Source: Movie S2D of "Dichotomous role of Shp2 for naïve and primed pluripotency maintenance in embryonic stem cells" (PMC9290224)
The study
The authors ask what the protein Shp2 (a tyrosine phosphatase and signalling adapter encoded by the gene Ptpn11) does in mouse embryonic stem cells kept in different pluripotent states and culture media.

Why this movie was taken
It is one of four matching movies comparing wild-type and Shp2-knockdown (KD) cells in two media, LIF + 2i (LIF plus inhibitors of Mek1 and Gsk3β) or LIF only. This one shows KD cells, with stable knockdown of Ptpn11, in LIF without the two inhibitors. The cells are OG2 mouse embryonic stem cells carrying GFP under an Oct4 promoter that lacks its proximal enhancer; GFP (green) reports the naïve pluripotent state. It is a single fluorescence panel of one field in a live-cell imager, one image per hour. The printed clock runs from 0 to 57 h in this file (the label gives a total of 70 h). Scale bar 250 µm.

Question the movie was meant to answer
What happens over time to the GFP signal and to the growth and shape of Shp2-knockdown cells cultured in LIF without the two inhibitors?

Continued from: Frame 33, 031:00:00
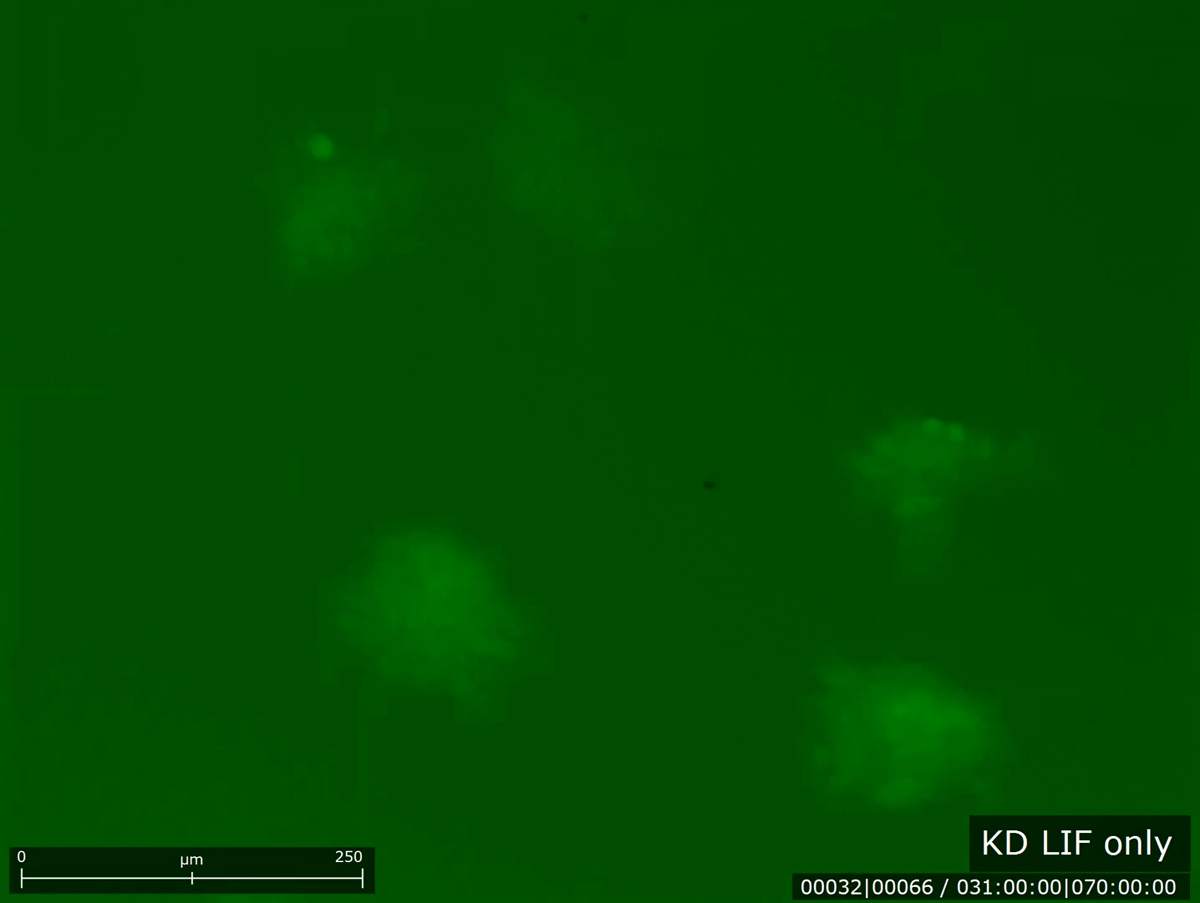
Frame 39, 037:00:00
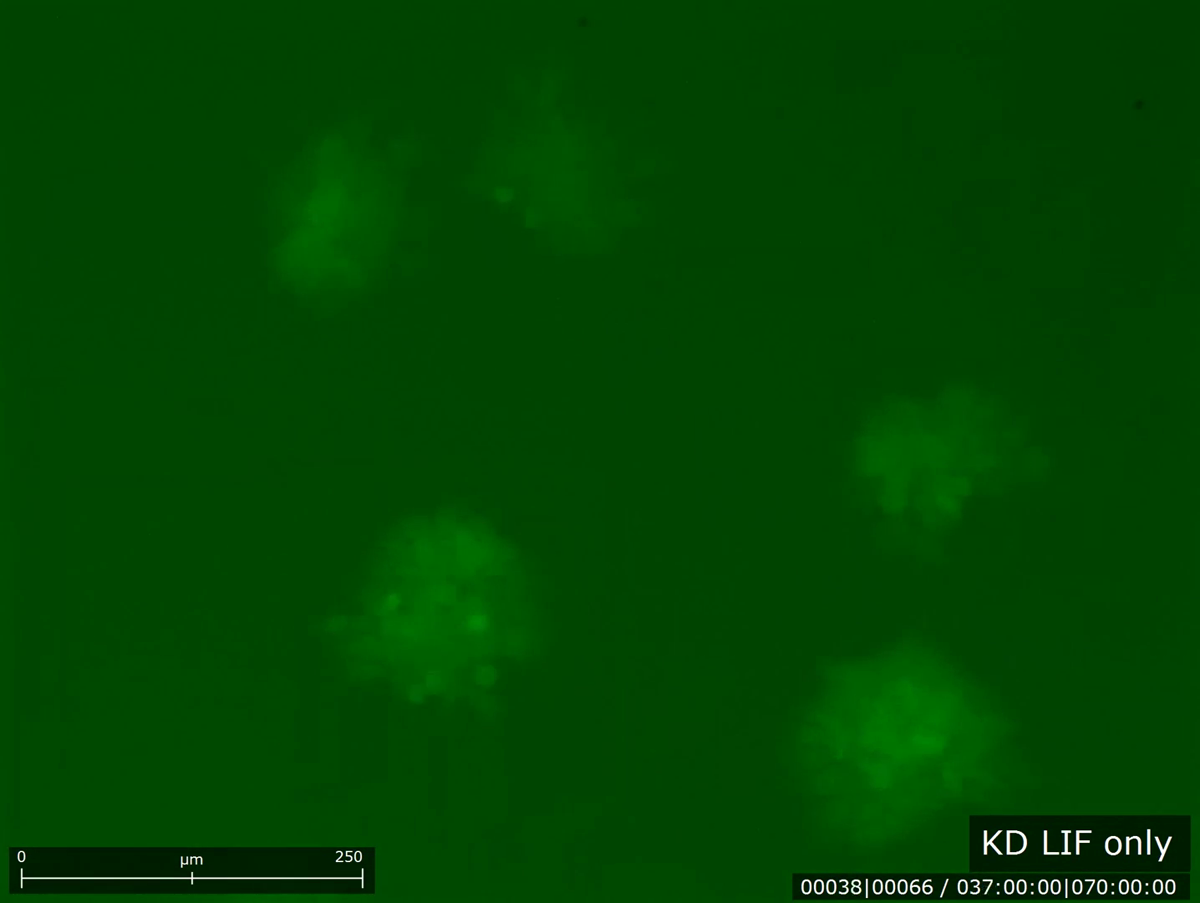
The knockdown cells keep dividing and spreading without obvious loss of GFP. Every group gains area, and summed GFP rises about 1.3–1.5-fold in six hours, close to the 1.4-fold a half-day cycle would add, so GFP synthesis keeps pace with growth. The largest group expands from about 110 to 155 µm across its shorter axis and stays bright. The central group gains least, about a quarter in area, and becomes lumpier; added cells may be stacking in layers, though sharper focus could also reveal its texture.

In the right-hand group, rounded cells appear at one edge at 32 h. Its lower arm is gone by 33 h, but a fainter skirt occupies the same place again from 34 h, and two rounded cells sit along the side arm at 34 h. The T becomes a lobed patch that by 37 h covers over 40% more area than at 31 h. Its cells therefore fill in between the arms as they multiply; any contraction that pulled in the lower arm was brief.

Most rounded cells fade within an hour or two, fitting mitosis, but several scattered across the central group at 37 h could also be dying. The upper-right group is still faintly GFP-positive.

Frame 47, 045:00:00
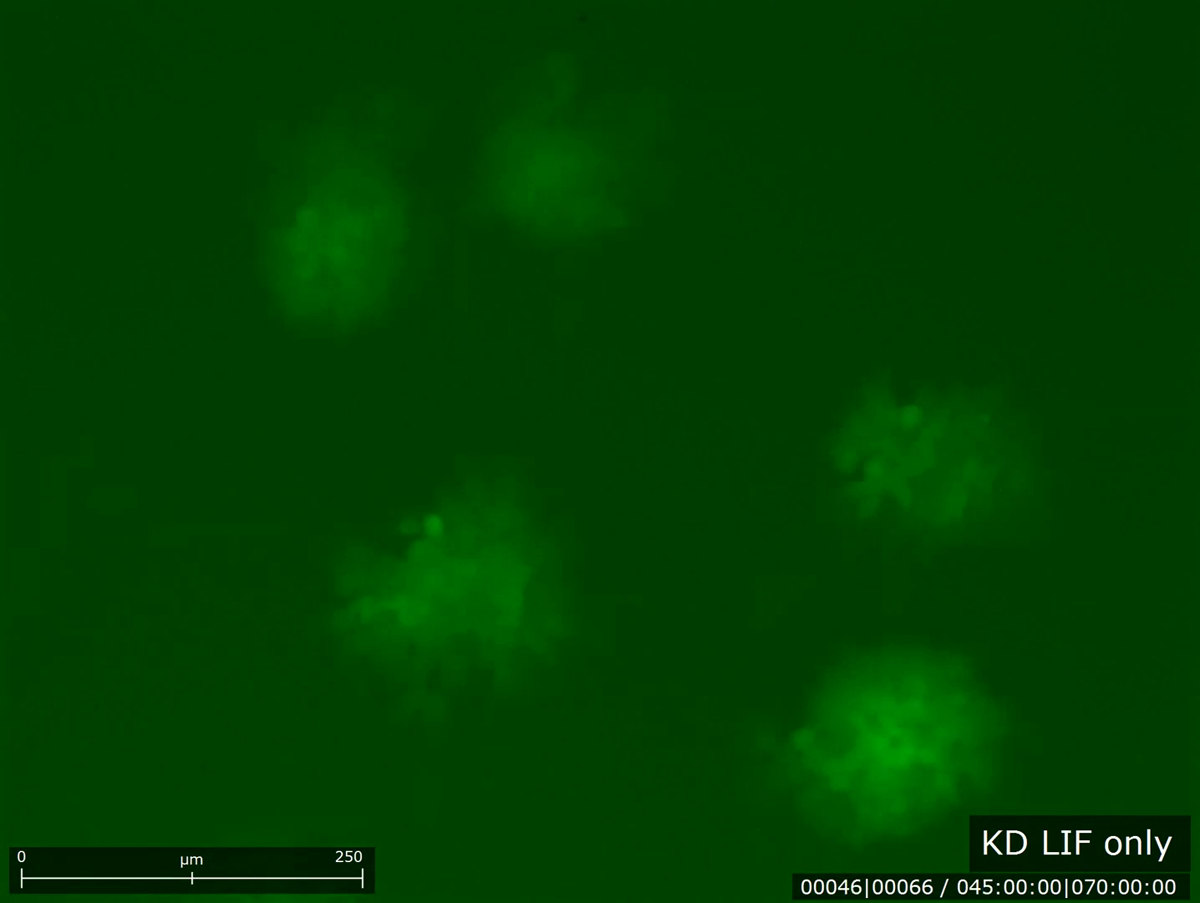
The knockdown cells keep GFP at all five sites, and some colonies now thicken instead of only spreading. The brightest colony, the largest at the start, loses its angular outline, becoming a rounder mass about 150 µm across. Its area grows only about a tenth while its summed GFP rises about 1.6-fold, and the background darkens slightly, so added glare cannot explain its brightening core. Its cells are probably piling into a dome through division and E-cadherin adhesion, with continued GFP synthesis. The upper-right group also gains a brighter core by 44–45 h and roughly doubles its summed GFP, which argues that its earlier faintness was not lasting enhancer shutdown.

Other groups organise differently. The central group widens from about 155 to 180 µm with a frayed edge, suggesting outward protrusion, and now covers slightly more area than the brightest one. Dark gaps open in the right-hand group, which could be loosened contacts or GFP-poor cells. The upper-left group shifts its dense core at 41 h, leaving a faint extension behind.

The central group's scattered bright cells disappear by 38 h, and most of those in the right-hand group at 44 h are gone an hour later. Mitotic rounding fits, but dying cells could also detach.

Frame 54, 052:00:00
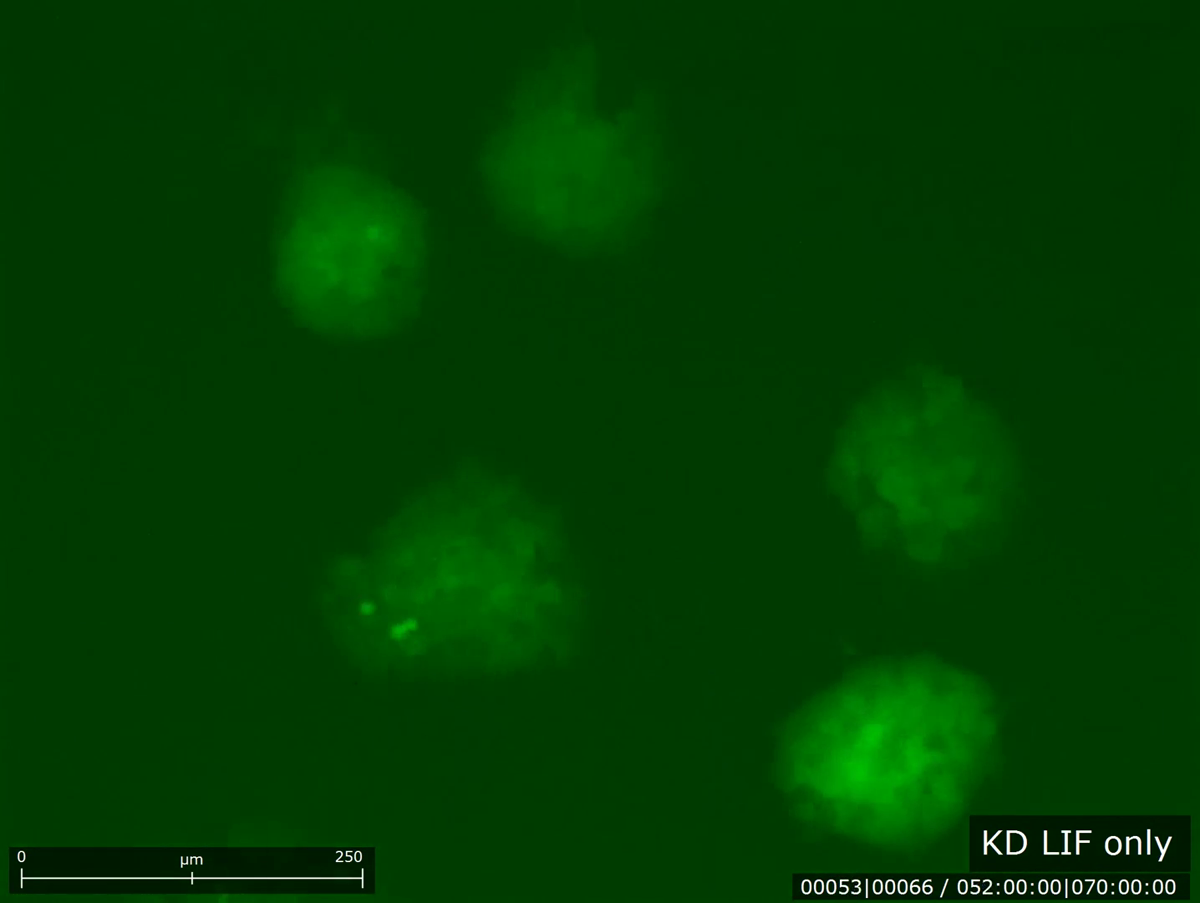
The knockdown colonies are smoothing into rounder masses that keep GFP, but only some stop spreading. A half-day cycle would add about 1.5-fold more cells in seven hours; the brightest and upper-left colonies gain no area while their summed GFP rises about 1.4-fold, so new cells are probably stacking into domes with GFP synthesis continuing. The upper-right colony instead widens by about 30% in area, and the right-hand and central ones by about 10%. E-cadherin adhesion and actomyosin tension at the colony edge probably drive the rounding, although sharper focus may exaggerate the crisp borders.

The upper-left colony shows rounding best: a thin GFP-positive strand spans the gap to its upper-right neighbour from 46 h, breaks up by 50 h and is gone by 51 h, when the colony pulls into a compact oval. The right-hand colony largely fills its gaps, so the loosening at 45 h was temporary.

The central colony's frayed edge tidies, but its summed GFP rises only about 13%, the least of the five. Small bright bodies recur on one side from 46 h, with tiny fragments at 49 and 50 h and a close pair that persists from 50 to 52 h. That is longer than typical mitosis, so some are probably dying cells, and cell loss could explain the slow gain.

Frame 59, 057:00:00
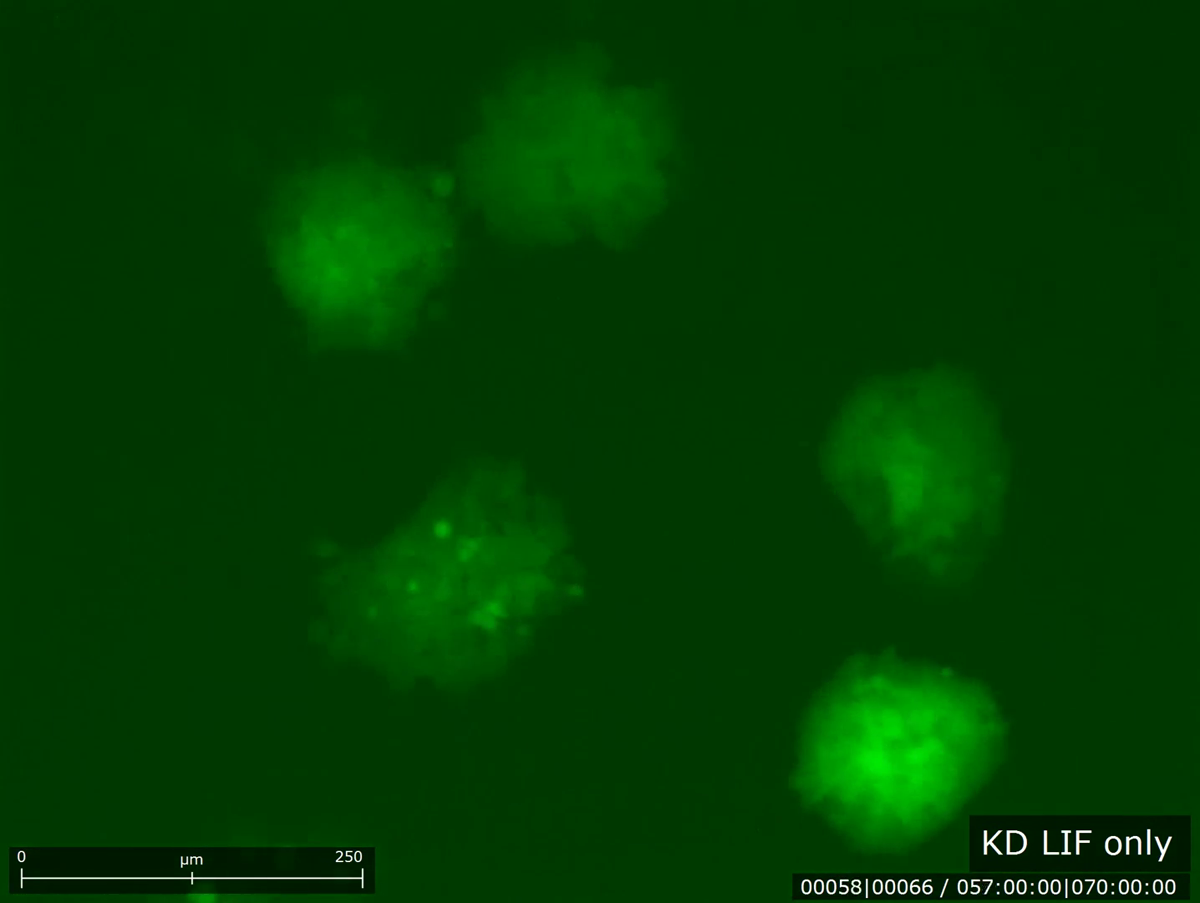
The knockdown colonies stay GFP-positive and now diverge clearly in shape. The brightest colony keeps rounding up: it brightens progressively while narrowing slightly to about 155 µm, as expected if dividing cells stack into a dome with GFP synthesis continuing. The right-hand colony also stays smooth-edged and brightens with little change in area. The two upper colonies instead spread from about 110 to 135 µm and 130 to 155 µm, almost closing the gap between them, where a small GFP-positive body, perhaps a shed or migrating cell, appears by 56 h.

The central colony, now the largest in area, frays again and stops expanding, and its summed GFP rises only about 12% while the others gain 30–50%. Its bright bodies dwindle by 54 h, then many appear across it by 56 h. One stays near the same place from 55 to 57 h, longer than typical mitosis, so some may be dying or rounded cells sitting on top. Cell loss could explain its slower gain, but weaker enhancer activity there cannot be excluded.

Sustained GFP fits retained naïve-reporter activity without 2i, but attributing it to Shp2 loss needs the matching wild-type movie.

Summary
Mouse ES cells stay naïve when LIF–Stat3 signalling outweighs Fgf–Erk signalling. In other work, Shp2 promotes Erk activation and restrains Stat3 [PMC3924847], so its knockdown might partly replace the missing inhibitors. Five small GFP-positive groups, about 25–40 µm long, start the movie. They grow from the first hours and by 18 h have broadened, several into cornered or teardrop shapes, probably through division, actin-driven protrusion and adhesion. GFP per unit area falls while they flatten, lowest at about 23–31 h, but summed GFP rises throughout. A fade at 24 h reverses at 25 h, so it was optical. From 25 to 37 h the groups spread into ragged, lumpy colonies, with brief bright rounded cells that fit mitoses. From about 40 to 52 h they become rounder and smoother, and some stop spreading, probably through E-cadherin contacts and cortical tension. By 57 h the colonies measure roughly 120–200 µm across and differ: the one that began largest is brightest and probably domed, the right-hand one is smooth-edged with a bright core, the upper two are broad, and the central one covers most area and is frayed with scattered bright bodies. All five still carry GFP.

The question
The knockdown cells keep GFP without 2i and grow from small groups into large colonies (0, 18, 37 and 57 h; disregard 24 h). Each colony gains about 13–25-fold in area and 20–35-fold in summed GFP, doubling about every 11–12 h, close to the 12–14 h reported for ES cells [PMC5658514]. This requires continued synthesis rather than leftover protein, unless display scaling changed greatly. Shape moves from spreading to partial, uneven compaction. The matching wild-type movie in LIF only also keeps GFP, but its cells flatten into loose, merging sheets with many separate cells, and GFP per unit area halves by 24 h and stays low; here it falls similarly, then recovers above its starting level. Knockdown therefore goes with denser, brighter colonies rather than with GFP kept versus lost. This is one field per condition, thickness affects brightness, GFP lags enhancer shutdown and GFP-negative cells are invisible, so naïve state and a direct role for Shp2 are only partly supported.

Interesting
Colonies diverge in GFP and shape by 57 h under shared conditions. This could reflect heritable differences in founder state or residual Shp2, or simply thickness. The divergence is clear; its cause is uncertain. Confocal GFP measurement per nucleus, followed by Shp2, Nanog and phospho-Erk staining of the same colonies, would test this.

Small bright bodies recur in the central colony, especially at 37, 46–53 and 55–57 h; a pair lasts from 50 to 52 h and one body from 55 to 57 h. Over 45–57 h this colony's summed GFP rises only about 1.3-fold, against about 1.8–2.5-fold in the others. Mitosis probably explains the brief bodies, while lasting ones may be dying or extruded cells, and their loss could slow this colony. My confidence is moderate. Imaging a histone reporter with a caspase-3/7 dye every 5–10 minutes would separate these.

Several colonies spread, then round up and smooth after about 40–45 h. Growing cell–cell adhesion and tension may overcome substrate adhesion, which Shp2 influences in other cells. I am fairly sure of the shape change but not the mechanism. Blocking E-cadherin or myosin II, alongside wild-type controls and Shp2 rescue, would test it.

